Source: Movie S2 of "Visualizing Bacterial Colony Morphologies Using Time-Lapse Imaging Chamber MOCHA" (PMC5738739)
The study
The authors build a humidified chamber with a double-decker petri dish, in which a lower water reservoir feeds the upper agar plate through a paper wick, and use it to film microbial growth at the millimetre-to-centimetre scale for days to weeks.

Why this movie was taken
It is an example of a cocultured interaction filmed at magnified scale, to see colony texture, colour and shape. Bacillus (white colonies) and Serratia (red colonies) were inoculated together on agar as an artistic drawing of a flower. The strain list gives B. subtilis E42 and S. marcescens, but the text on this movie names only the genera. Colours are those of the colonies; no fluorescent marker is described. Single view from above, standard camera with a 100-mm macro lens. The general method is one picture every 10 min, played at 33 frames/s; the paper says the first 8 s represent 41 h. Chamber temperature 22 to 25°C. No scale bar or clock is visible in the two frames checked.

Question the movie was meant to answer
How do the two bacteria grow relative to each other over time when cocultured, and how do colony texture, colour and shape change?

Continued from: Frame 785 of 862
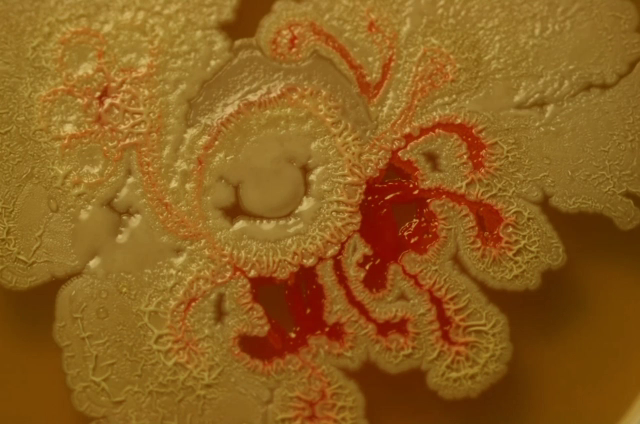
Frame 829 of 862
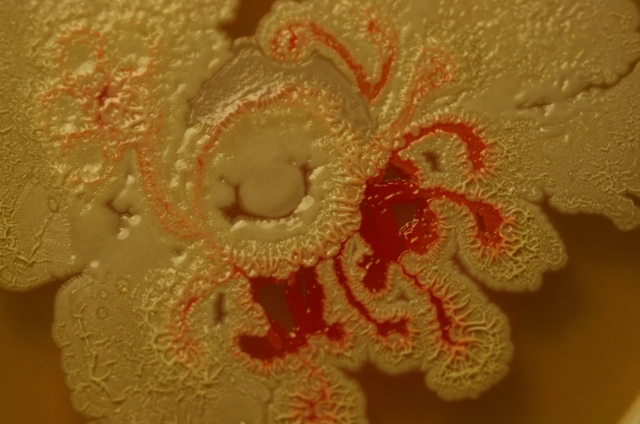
Older Bacillus mat is still turning wet and smooth over about 7.3 h, while the outer, drier-looking mat keeps folding. Around the petals and along the upper mat, fine wrinkles have rounded further into glistening swellings, and the dome beside the stem blends more smoothly into the neighbouring mat. Inside the loop, the smooth layer has extended across most of the upper band toward the pigmented rim. Mucoid polymer or osmotically drawn water is probably accumulating there, although ageing matrix could also be loosening.

The inner part of the gap between the right-hand lobes has closed further under smooth material, leaving a short isolated slit. This supports bridging by a slow gel, since the lobes' outer margins did not advance visibly. In the thinner growth beyond the uppermost right-hand branch and at the far left, short branching wrinkles became clearer, so a stalled edge does not mean all growth behind it has stopped; drying could also sharpen them.

Serratia's upper cores and the junction held nearly steady, while the two lower cores lost about 7% of their pigmented area, so Bacillus still encroaches there slowly.

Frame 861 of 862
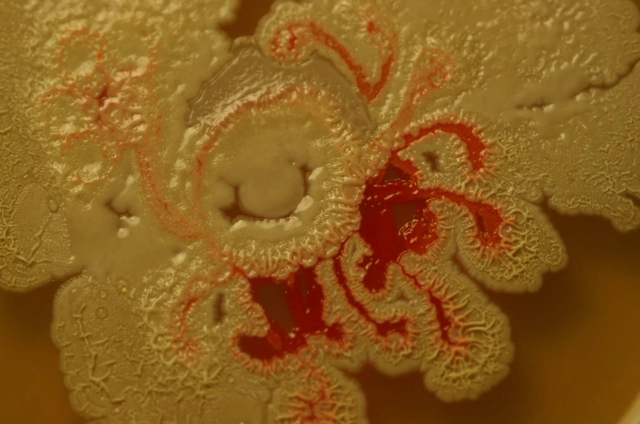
Mucoid material is still levelling relief in the older Bacillus mat over about 5.3 h, to about 143 h, while the outer boundary holds. Beside the gap between the right-hand lobes, the isolated slit narrowed gradually and the small glistening folds below it flattened into a smooth surface. A viscous gel relaxing, or slowly gaining polymer or water, fits this steady change better than new cell growth, since the lobes' outer margins did not visibly advance. The stiff wrinkle nets around the Serratia branches barely changed, so matrix probably remains firm there.

Serratia's upper cores and the junction held, but the longest lower core is still thinning, by about a tenth. The movie therefore ends with probable Bacillus covering far more agar, after early spreading and later folding, and Serratia largely confined to the middle of its drawn tracks and still slowly losing pigmented area at its lower branches. Where its pigment thinned, overgrowth, mixing and killing cannot be separated, and lasting pigment does not prove living cells.

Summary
Two bacteria grew from a mixed drawing into a spatially divided community. Densely seeded tracks gained relief slowly from the first hours, while sparse ones became visible between about 9 and 16 h. Serratia pigmented most tracks only afterwards, by 24 to 34 h, probably by making prodigiosin as it became crowded, but spread little beyond them. From about 26 h, probable Bacillus broke out as opaque growth. By 36 h it sent tendrils from several petals, and by 47 h these had merged into mats, with spreading cells probably leading and dividing cells filling in behind. Its mats buckled into wrinkles from about 46 h on the flower head and widely by 79 h, as expected of a stiff matrix, and Serratia's pigment thinned in the petals, stem and loop. From about 70 h pale serrations narrowed the right-hand Serratia cores. The outer front nearly stopped near 115 h, but the lower cores kept narrowing more slowly to the end. From about 100 h to the end at 143 h, wet, probably mucoid material smoothed much of the older mat.

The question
The movie answers partly. Serratia dominated visibly first (frames 145 to 219). Probable Bacillus then covered far more agar (frames 283 to 475) and kept spreading on the right until about frame 647, with only slight creep afterwards. Serratia's loss was uneven: between frame 403 and the end, the two lower right-hand cores lost about 70% of their pigmented area and the uppermost about 45%, while the branch junction and the bottom cluster lost only about 10 to 20%. Texture changes are clear: streaks became mats, then wrinkles (frames 361 to 475), then partly smooth, glossy domes (frames 647 to 861). Relative cell numbers are not answered, because pigment and opacity stand in for species, the initial mixture is unknown, and this movie has no single-species control. Pigment loss could mean overgrowth, mixing, killing or reduced synthesis.

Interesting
The junction and bottom cluster of Serratia kept their pigment for days while projecting branches were worn away from the edges, and the dull patches enclosed by the cores stayed unfilled. High Serratia density may locally restrain Bacillus, or Bacillus may have been scarce there from the start. The pattern is clear but its cause uncertain. Varying inoculum ratios with fluorescently tagged strains, and using a prodigiosin mutant, would test this.

Probable Bacillus mats left narrow gaps where they met, some lasting until the end. Nutrient depletion or secreted inhibitors could cause this; I am moderately sure growth was locally restrained. Adding nutrients to a gap, or placing fresh cells on agar cut from it, would separate these.

The old interior became wet and smooth while wrinkles persisted around the right-hand branches. In other work, B. subtilis colonies need both poly-γ-glutamate and exopolysaccharide to wrinkle, and become smooth, glistening droplets with poly-γ-glutamate alone (PMC12934947, a preprint), so Bacillus may shift that balance or loosen ageing matrix; Serratia products or lysis could contribute. The transition is clear, its chemistry unknown. Assaying poly-γ-glutamate, matrix reporters and viability by region, with matrix mutants and Bacillus alone, would test this.

